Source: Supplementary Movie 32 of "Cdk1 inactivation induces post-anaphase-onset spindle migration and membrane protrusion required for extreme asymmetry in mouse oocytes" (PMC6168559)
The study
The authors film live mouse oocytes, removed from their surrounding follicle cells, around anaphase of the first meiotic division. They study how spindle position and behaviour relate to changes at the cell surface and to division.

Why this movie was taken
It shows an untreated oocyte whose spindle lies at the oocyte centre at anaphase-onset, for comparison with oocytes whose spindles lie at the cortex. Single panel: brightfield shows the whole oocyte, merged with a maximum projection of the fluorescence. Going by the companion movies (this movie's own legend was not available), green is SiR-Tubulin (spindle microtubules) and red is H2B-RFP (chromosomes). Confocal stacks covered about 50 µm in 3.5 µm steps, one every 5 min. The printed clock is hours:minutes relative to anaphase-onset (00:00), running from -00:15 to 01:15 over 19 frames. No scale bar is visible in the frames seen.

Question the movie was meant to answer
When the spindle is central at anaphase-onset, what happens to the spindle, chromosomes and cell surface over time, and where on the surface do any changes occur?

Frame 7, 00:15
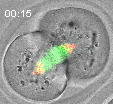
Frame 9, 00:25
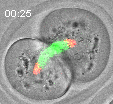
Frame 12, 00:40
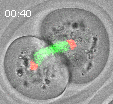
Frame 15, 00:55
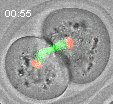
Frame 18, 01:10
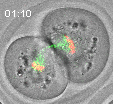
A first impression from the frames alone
The ring closes off-centre, near the flank that furrowed second. Frames: at 00:10 the chord joining the two indentations crosses the spindle near its middle. The leading furrow reaches the spindle edge by 00:15. By 00:55-01:10 the microtubule waist lies close to the trailing notch, roughly a quarter or less of the way along the visible interface. The spindle midpoint began slightly closer to the leading flank, so the final closure point is on the opposite side. Inference: the leading furrow kept advancing and carried the midzone across the cell while the trailing side acted almost as a hinge. Proximity may decide which flank starts, but the later imbalance in ingression would decide where the ring closes. The notes describe bowing but not the eccentric midbody.

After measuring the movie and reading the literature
The early furrow leaves the closure point off-centre
In two of three mouse egg cells filmed dividing from near their middle, the side that pinched in first travelled farther, the spindle bent away from it, and the cell closed past its own centre, nearer the later side.

Limits first: no membrane or myosin label and no 3D view is available, so the pushing mechanism cannot be tested, and one comparable movie goes against a simple version of it.

The observation holds. At anaphase-onset the spindle midpoint lies 40 px from the lower-right cortex and 45.5 px from the upper-left. Both flanks furrow, the nearer slightly ahead (10.4 v 6.1 px at 00:10). After the leading furrow reaches the spindle edge at 00:15, the midzone moves away from it, 12 px by 01:05, while the line joining the chromosome masses moves at most 5.5 px. The spindle bends. The waist ends 0.22 of the way along the visible interface from the trailing notch (0.12-0.32).

That ratio overstates the effect. As the halves round up, the trailing notch opens inward more than the leading one. On the original diameter the closure point moves from 0.53 to 0.40; the leading side covers about 51 px and the trailing about 34. The trailing flank is slower, not a hinge.

Near flank first holds in 3 of 3 central oocytes; bending with closure past the centre holds in 2 of 3. In Movie 26 (ML-7) the upper flank leads strongly, the midzone is displaced up to 13 px, and the waist goes from 0.45 to 0.59 of the diameter. The extreme eccentricity is transient: 0.17 of the interface at 00:45, 0.46 at 01:15. In Movie 27 (ML-7) the near flank also starts ahead (6.9 v 4.1 px) but the lead is nearly gone five minutes later (7.7 v 6.8), the spindle stays straight and the waist stays near 0.5. Being first is therefore not enough. Movie 31, with a cortical side-on spindle, shows one-sided carriage over 33 px, mostly of the whole spindle.

The best reading is ordinary asymmetric ring closure with a lasting lead. Lobe rotation remains a real rival; tilt alone is less likely because it does not change position along the notch-to-notch chord.

The source paper reports that the nearer cortex furrows first (Movie 26 legend) and that a one-sided furrow tracks across the midzone (Movie 31 legend). It calls Movie 32 relatively symmetrical; Fig 8e shows the eccentric waist without comment. In C. elegans, delay times closure speed already explains ring eccentricity. What is left is a small point: in two oocytes an initial offset is reversed rather than kept.

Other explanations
1. Rotation or rounding of the two lobes inside the zona bends the spindle and opens one notch wider (20% as main cause; certain contributor to the notch ratio). For: the trailing notch recedes 23 v 13 px; in Movie 26 the ratio drifts from 0.17 to 0.46 after bowing peaks; Movie 27 has first contact without bowing. Against: in Movies 32 and 26 bowing grows just after the furrow meets the spindle.
2. Projection or overlap of tilted lobes (10%). For: one brightfield plane, maximum-projected spindle, broad interface band. Against: tilt about the notch-to-notch chord does not change position along it, and Movie 26 shows crisp furrows. A 3D view, the test that would refute the finding, is not available.
3. Drift (<3%): the outline stays centred, and the bow is measured relative to the chromosome masses.
4. Actin-driven spindle migration (<5%): would move the whole spindle along its axis; here the shift is across the axis and larger at the midzone than at the poles.

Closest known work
Nearest: PMC10709429 (passages opened). C. elegans zygote, 4D: ring eccentricity is set by leading/lagging delay times closure speed (r = 0.93, n = 39). It also states that transverse spindle off-centring induces one-sided furrowing, citing earlier work including Rappaport and Conrad 1963. Same rule; differs in organism, and I saw no midzone bending or reversal of an initial offset in those passages.
PMC12013513 (passages opened): anillin-dependent unilateral furrowing and eccentricity in C. elegans.
PMC7341875 (passages opened): same group; Nampt-depleted mouse oocytes furrow unilaterally on the side closer to the midzone; off-centre position is along the spindle, not across the plane.
PMC3256179 (passages opened): symmetric mouse MI with central chromosomes; eccentric closure not seen there.
PMC7349700, PMC12916326: openings only; unilateral furrows in other systems.
Left as new: central mouse oocytes closing past the centre on the side away from the early furrow (2 of 3).

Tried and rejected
- Narrowest-slice waist detection on a straight axis failed once the spindle bowed; replaced by the plane equidistant from the chromosome masses.
- Movie 27 frame 3 cortex fit scattered (30-37.5 px); frames 4 and 5 used.
- Minimum-over-lines values in a check include hits on internal texture (for example 16.5 and 19 px); medians were used.
- Movie 29 gave no usable division.
- Rejected: trailing flank as a hinge (path lengths); 'graded by starting offset', stated in my first draft (6%, 10%, 3% v 13%, 14%, 4%); 'first to furrow is enough' (Movie 27).
- Not possible: 3D ring centre, myosin asymmetry, the paper's other five central oocytes.

